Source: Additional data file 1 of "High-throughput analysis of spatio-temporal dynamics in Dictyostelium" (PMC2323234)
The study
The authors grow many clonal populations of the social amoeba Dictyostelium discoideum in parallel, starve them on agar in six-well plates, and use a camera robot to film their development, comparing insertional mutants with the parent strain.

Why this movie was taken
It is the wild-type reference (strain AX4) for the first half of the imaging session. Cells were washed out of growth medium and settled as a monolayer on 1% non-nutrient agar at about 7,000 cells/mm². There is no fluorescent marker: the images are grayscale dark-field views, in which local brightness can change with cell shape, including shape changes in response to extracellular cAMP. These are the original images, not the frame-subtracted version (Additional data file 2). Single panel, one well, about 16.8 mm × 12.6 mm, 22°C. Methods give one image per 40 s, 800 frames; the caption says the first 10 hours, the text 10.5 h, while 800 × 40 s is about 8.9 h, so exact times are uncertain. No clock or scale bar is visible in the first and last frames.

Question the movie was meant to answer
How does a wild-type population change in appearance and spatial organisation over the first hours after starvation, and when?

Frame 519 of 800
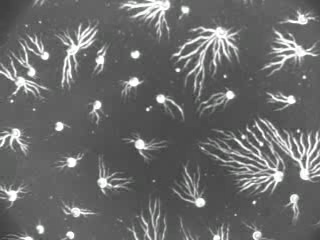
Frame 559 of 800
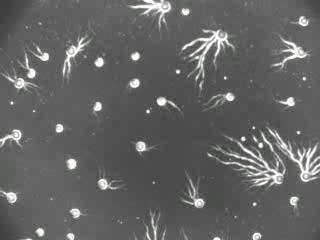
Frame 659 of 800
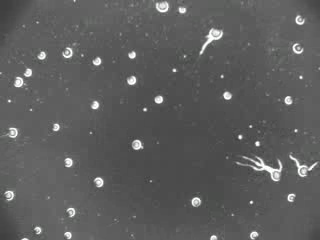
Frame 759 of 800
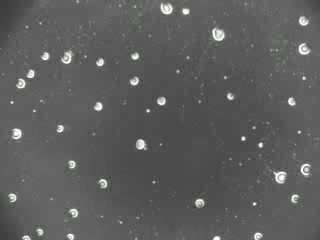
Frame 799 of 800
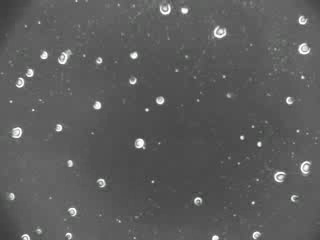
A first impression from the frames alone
The first mound to fade is not the first to finish aggregating. Seen: the right-centre mound still has a short tail at about frames 593-616, yet it fades to a faint spot between about frames 753 and 799. Mounds in the upper-middle and left that had lost their arms by about frames 519-525 are still bright at the end. Its stream arms had also dimmed along their length, not simply shortened, over frames 519-593. The last note explained the fading by staggered development, but that should make the earliest mounds change first. Inference: the time from mound to tip or finger varies between neighbouring groups, perhaps with cell number, prestalk fraction or local ammonia and humidity. The notes report that the later movie shows a slug-like object leaving this place, which makes collapse unlikely.

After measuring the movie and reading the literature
Finishing aggregation early does not mean leaving early
In one dish of genetically identical amoebae, the order in which 28 clumps finished gathering their cells did not significantly predict the order in which they became crawling slugs: 15 left within about three hours of the second movie's start, while 13 stayed as round mounds for about 4 to 18 hours.

No replicate well, side view, cell-type reporter or cell count exists here, so cause cannot be tested and the claims cover 28 mounds in one well.

Starving Dictyostelium cells stream into mounds; a mound then raises a tip, stands up as a finger and usually topples into a migrating slug. The first reader noticed a mound right of centre that faded at the end of the movie although others had finished aggregating before it.

That is correct. The mound lost its last stream at about frame 613, 18th of 28, yet kept only 23% of its scattered light by the end, the least of all. Background and neighbours barely changed, so this is not lighting. But it is not a clean reversal: seven other mounds were dimming too, and the second to fade (28) was among the first three to finish. The dimming of its arms is shared by the three other modest-sized mounds checked.

The continuation movie explains the fading. It opens in register with the first. The mound is now a small dark spot which lies over and crawls off as a slug within about 45 frames. The slug is seen; the upright finger before it is inferred. Among 20 mounds under 90 pixels, those that had dimmed most became slugs earliest (rho 0.82).

Following 28 mounds through both movies, 15 became slugs within about 2.6 h of the second movie's start and 13 between about 4 and 18 h. When a mound finished aggregating did not significantly predict when it left (rho 0.29, p 0.13), though a weak tendency in the expected direction cannot be excluded: the earlier finisher left later in 40% of pairs, not half.

Size gives a mixed answer. Area at frame 701 correlates with later departure (rho 0.57, p 0.001). Against a causal reading, the relation vanishes among the 16 small mounds (rho 0.09), territory area is not significant (p 0.07), and mounds already becoming fingers may simply look smaller. One nearly matched pair, 11 and 15, became slugs about 15 h apart; the late one sat round, then shrank and toppled within about 80 frames. Some late mounds were touched or passed by slugs before leaving.

So dwell time varies between neighbours in this well, and completion order does not simply set it. Cell number, prestalk fraction, ammonia and humidity remain guesses.

The source paper says only that most mounds are slugs by 18 h and shows the stages in Fig 1c. The nearest paper opened describes asynchronous small aggregates in ampk mutants. I found no per-mound order test in wild type, but classical literature was not reachable.

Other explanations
1. Focus, lighting or compression: against, local background and neighbours nearly constant, and a slug follows at the same spot; about 3%.
2. Collapse or dispersal: against, an intact slug leaves; about 1%.
3. Simple staggering, first to finish first to change: against, rho 0.29, p 0.13, and not positive given area; for, 60% of ordered pairs do not contradict it and mound 28 fits. A weak effect cannot be excluded with n=28; about 20%.
4. Size alone sets the delay: for, rho 0.57; against, the 11/15 pair, small late mound 1 (50 px, about S3 frame 430), large early mound 26 (87 px, frame 49), and no relation among small mounds; about 10%. Reverse dependence (mounds nearer to becoming fingers look smaller) is also open.
5. Local environment gradient: mounds low in the field may be earlier (partial rho about -0.38, p 0.05, manual times; -0.35, p 0.075, automatic), one of several positions tested; residuals show no spatial clustering (Moran -0.04, p 0.48). About 25% as a contributor.
6. Contact with roaming slugs: mound 16 is hit at about frame 121 and leaves merged; slugs pass close to mound 15 before it shrinks. Plausible for a few late mounds; causation untested and it cannot explain the early group.

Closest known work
Nearest opened: PMC5541345 (AMPK, passages). ampk-null cells form small aggregates that develop asynchronously, only a few proceeding to slugs; Ax2 forms mounds by 12 h, slugs at 16 h. Same: some mounds stay behind. Differs: mutant with small aggregates, no per-mound order. Left as new: a per-mound comparison of completion order and departure order in wild type, one well.
PMC2323234 (source, opened): same well and staging; asynchrony implied, not measured per mound.
PMC12711200 (ADGF, passages): adgf mutants make large mounds blocked without tips to 30 h; ammonia restores tips but not size, so large size and delay can be separated. Differs: mutant.
PMC3783435 (DhkD, passages): wild-type mounds elongate vertically into fingers, supporting the reading of the fading; mutant fingers asynchronous. No order test.
PMC4627915 (slug migration) was seen only as a search result, not opened. Classical work on aggregate size and timing did not appear in the searches, so prior report is possible.

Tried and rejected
Automatic completion times were reset by eye for nine mounds where debris or neighbouring stubs touched the mask, including all the 799 values; the conclusion did not change (automatic rho 0.34, p 0.07; corrected 0.29, p 0.13). Automatic slug times failed where a slug touched a mound or the tracker jumped; 13 times, all in the late group, were set or confirmed by eye from strips spaced 10-60 frames apart. Automatic and manual times give the same correlations, but the eye readings were not blinded. Spatial clustering of residuals: none. Within the early group neither size (0.12) nor completion (0.01) predicts order. Among small mounds neither completion (-0.13) nor area (0.09) does. Mound 19, a tiny fragment, was dropped. A check returned nothing and was rerun as a check. The gap between movies is unknown, so hours from completion to slug are approximate; differences within S3 are safer. About twenty correlations were tried without multiple-test correction.

